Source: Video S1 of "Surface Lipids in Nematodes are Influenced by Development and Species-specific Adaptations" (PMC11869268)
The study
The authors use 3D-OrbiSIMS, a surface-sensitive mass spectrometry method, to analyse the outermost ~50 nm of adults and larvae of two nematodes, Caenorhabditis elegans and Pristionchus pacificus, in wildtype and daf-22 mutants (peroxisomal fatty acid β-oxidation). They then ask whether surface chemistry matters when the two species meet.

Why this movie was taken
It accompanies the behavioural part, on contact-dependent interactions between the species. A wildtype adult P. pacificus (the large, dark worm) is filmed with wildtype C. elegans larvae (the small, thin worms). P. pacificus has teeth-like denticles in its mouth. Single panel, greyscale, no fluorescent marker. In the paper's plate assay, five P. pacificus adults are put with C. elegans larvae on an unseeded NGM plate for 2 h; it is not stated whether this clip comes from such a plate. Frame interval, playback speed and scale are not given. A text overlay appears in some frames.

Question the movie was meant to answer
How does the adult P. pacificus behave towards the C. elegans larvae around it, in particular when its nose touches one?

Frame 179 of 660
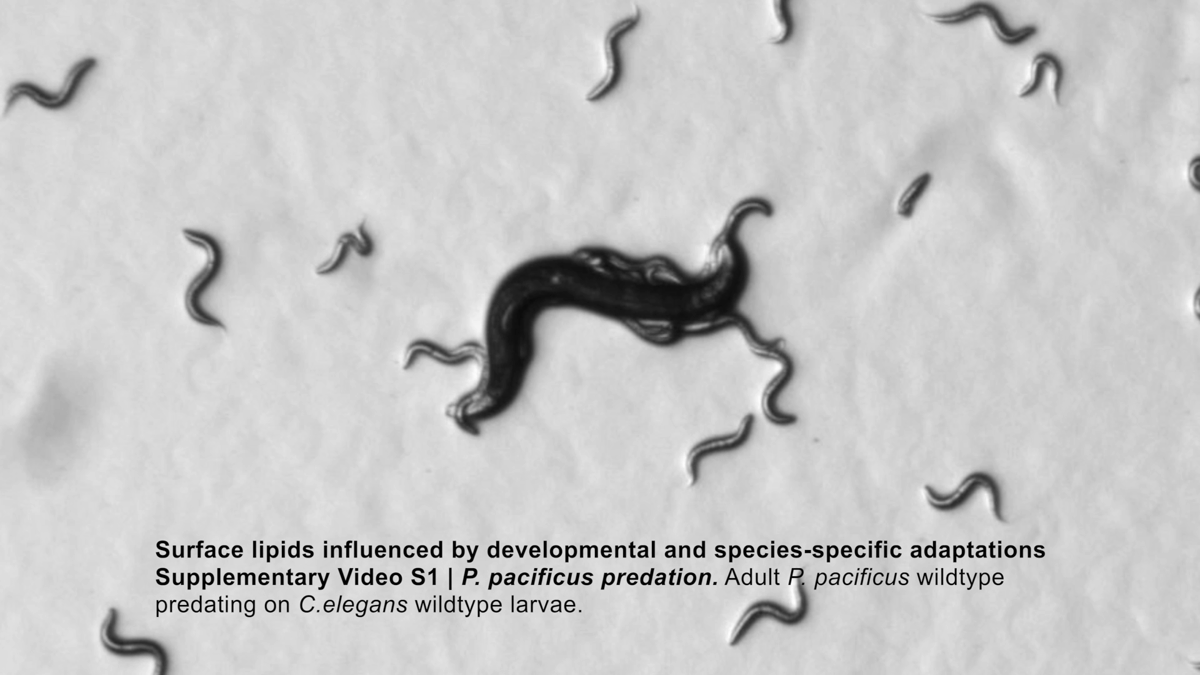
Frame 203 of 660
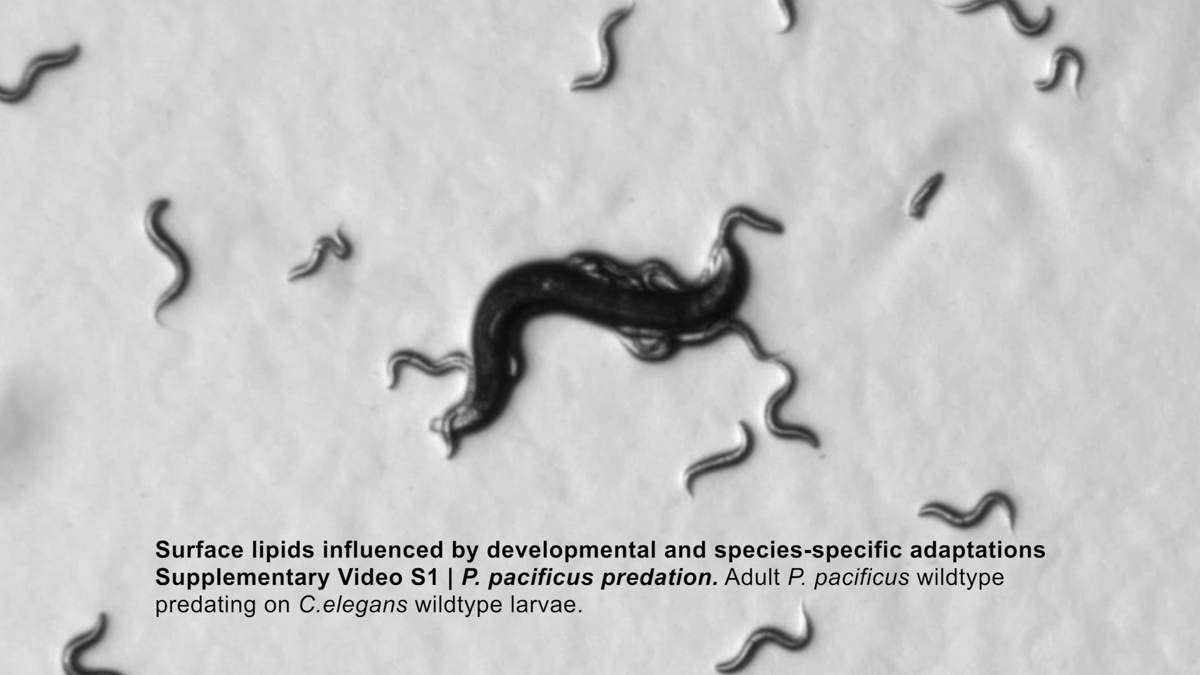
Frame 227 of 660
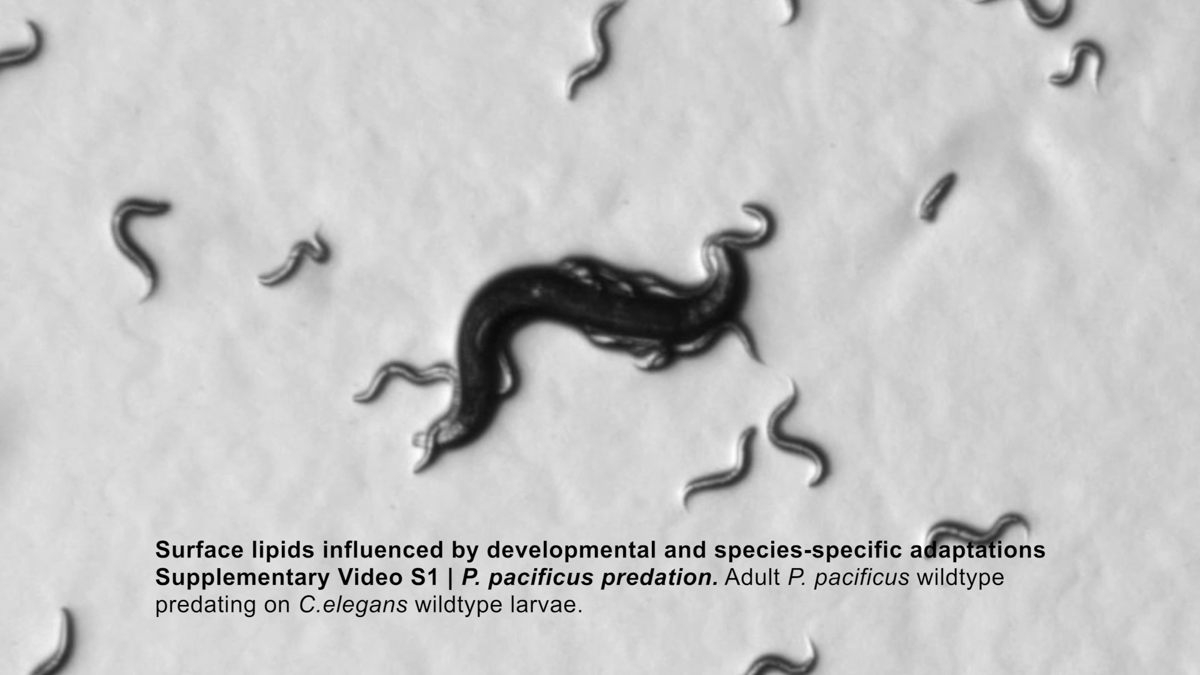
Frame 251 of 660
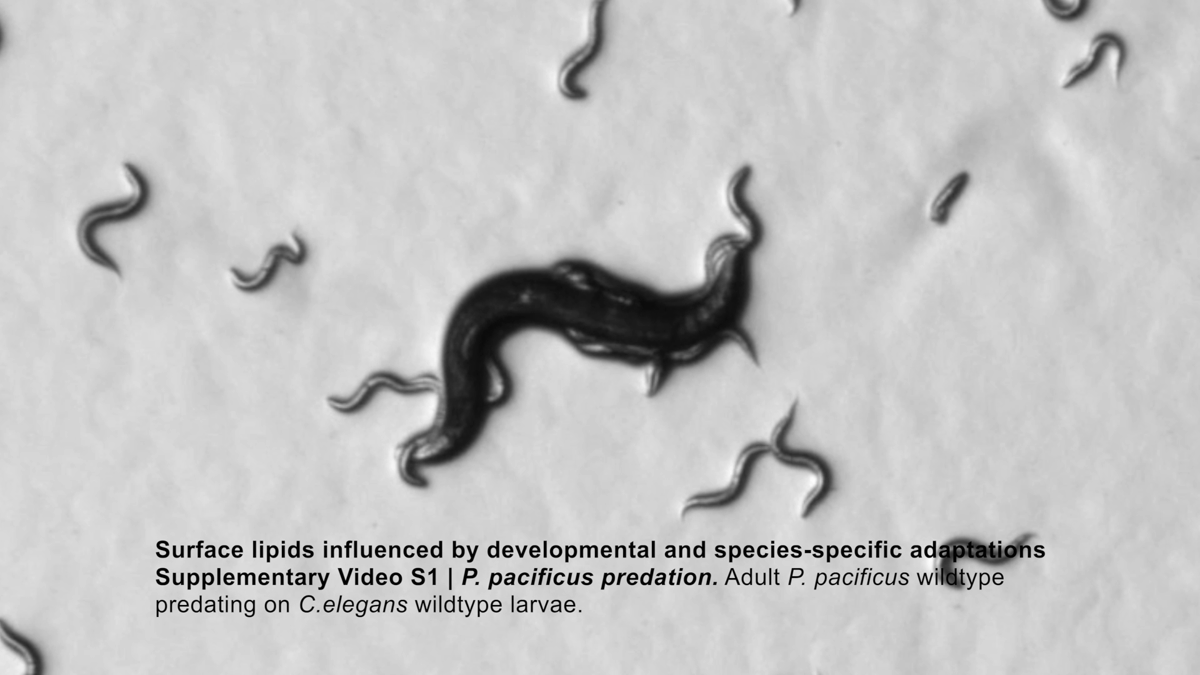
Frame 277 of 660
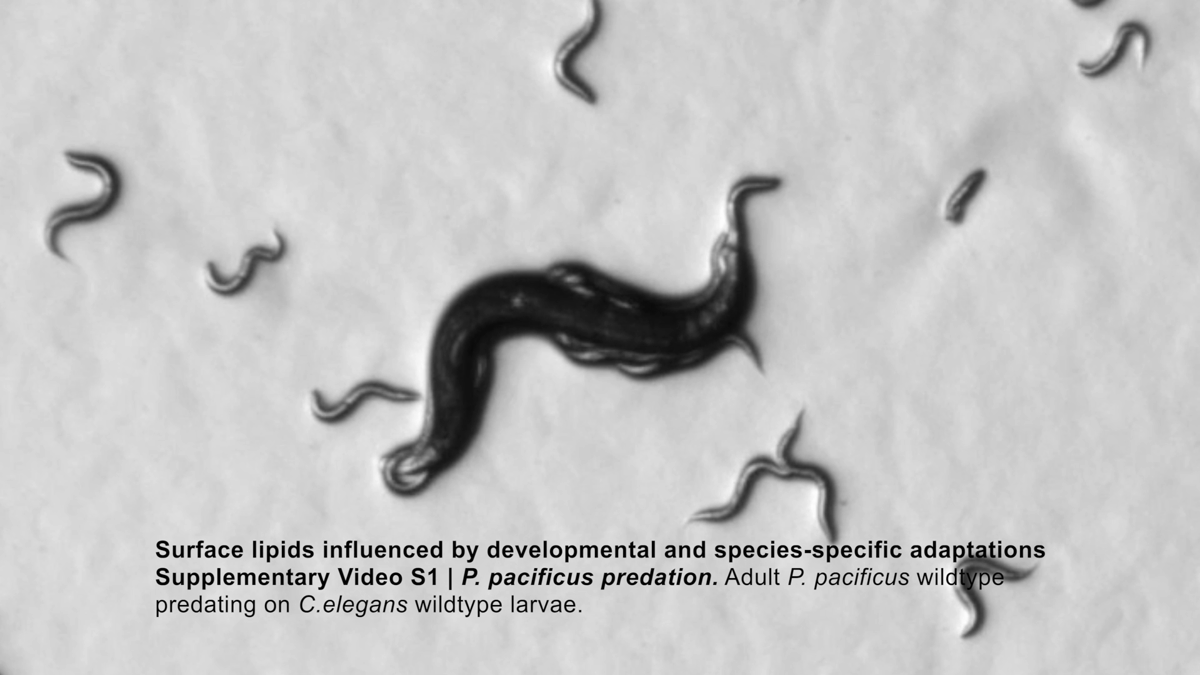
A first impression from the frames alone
One larva stays anchored at the predator's nose while others leave the same body. Frames: the nose settles on the larva at about 147, head sweeping stops, and the larva is still there at 557 despite repeated bending. In the same period larvae crawl off the tail, head first and intact. After about 361 the larva's rear is off the adult's head, so film along the head no longer explains the retention. Inference: the mouth is gripping it. Established: P. pacificus has movable teeth. Tooth, puncture and death are not resolved, and adhesion at the very tip remains possible.

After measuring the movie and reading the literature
Larva slides along predator's nose without leaving
A young C. elegans worm touched by a predatory worm's nose slid forward along it and then stopped making headway without getting free, which fits a weak bite but also plain sticking, since another larva stayed stuck to the predator's toothless tail for just as long.

An adult Pristionchus pacificus lies among C. elegans larvae; its nose comes to rest across one of them at about frame 147, and that larva has not left by 557. The first reader inferred a grip by the mouth. That cannot be decided here: the mouth is not resolved, there are no non-biting adults for comparison, and there is one adult, one nose encounter and one movie. Two tests that could be run went against a firm grip.

What is seen. Contact is continuous in all sampled frames, and the adult's head stops sweeping when it starts. The interval lies in the unmirrored part of the file. Frames before about 76 and after 557 are reversed playback, then nearly frozen, so the end of the hold is never shown.

First test: does the contact stay at one place on the larva? It does not. The length ahead of the nose grew from 52 to 88 zoom-corrected pixels between 161 and 367. The growth survives tracing error and persists where magnification is constant, at 299-367. Four other larvae, measured automatically, changed by 2-29%, against 66%. After 367 it fell again, from 88 to 76, with a slope that excludes zero, while a bend moved toward the larva's head. Part of this may be the rear folding over the nose. The lack of headway could therefore be reversing, not holding.

Second test: do larvae leave other parts of the adult sooner? Two did. But one stayed on the tail, which has no teeth, for over 420 frames, against at least 410 at the nose, and at least two were on the flanks at 557. Duration alone does not separate biting from sticking.

What favours a hold is limited: the head stops, the larva stays at the very tip while its rear swings free at about 361-397, and the tail larva slid out and left while the nose larva made no net headway (one against one). A weak bite with slipping (about 50%) is only slightly ahead of adhesion (about 40%).

The source paper shows the scene as predation (Fig. 4A, Video S1) without timing or analysis. The nearest paper opened, PMC7242318, defines a bite by slowed pumping and restricted prey movement, and reports that only half of bites kill on the standard diet. A living larva at the nose is therefore ordinary. All that is left as new is the slide in a single encounter, whose cause is untested.

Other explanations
1. Capillary or film adhesion at the nose, no jaw grip (about 40%). For: a larva stays on the tail for over 420 frames and others on the flanks to 557; contact position shifts forward and later backward; the rear hooks against the head from about 405; Fig. 4A shows larvae along the tail too. Against: contact stays at the very tip while the rear is free (361-397); the head stops sweeping at contact. Untested: no film is measured.
2. Firm penetrating bite from 147 (about 5%). For: the authors' label. Against: the slide; continued bending with no visible leak.
3. Adult merely resting, larva held by its own tail curl (about 5%). For: the adult hardly moves after 161; the curl is seen after 405. Against: the curl is absent at 361-397.
4. Editing artefact for 147-557: excluded, as this stretch is unmirrored and continuous. Zoom artefact for the slide: disfavoured, as it persists at constant zoom, 299-367.

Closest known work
Nearest: PMC7242318 (opened in passages). It defines a bite by slowed pumping plus restricted prey movement and mentions grasped prey; on E. coli OP50 only 50% of bitten prey are killed and about 10% eaten. Same: a hold without visible death. Differs: pumping was scored; no contact-point tracking in the passages read. Left as new: only the slide in one encounter.
PMC8022940 (opened): bite = restriction of prey movement; kill and feed scored separately.
PMC5677172 (opened): tooth movement and pumping by high-speed camera; supplies what this movie lacks.
PMC11957542 (opened): adult C. elegans escape most bites; adults, not larvae.
PMC12867699 (opened): machine-classified predatory states; no nose-versus-tail retention in the passages read.
Wilecki et al. 2015, J Exp Biol: bite assay, cited by these; not opened.

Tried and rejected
Anchoring from 147: rejected by contact-point measurement. A fixed anchor after 361, which I first favoured: weakened, since the late slope excludes zero. Longer retention at the nose: rejected by the tail larva. Frames 557-660 as more holding time: rejected, reversed then nearly frozen. First zoom estimate failed on a function argument, redone. Automatic lengths of other larvae vary by 3-14% (CV). Pumping and tooth movement not measured (unresolved; frame rate unknown). A search for nematode capillary sticking gave nothing relevant.

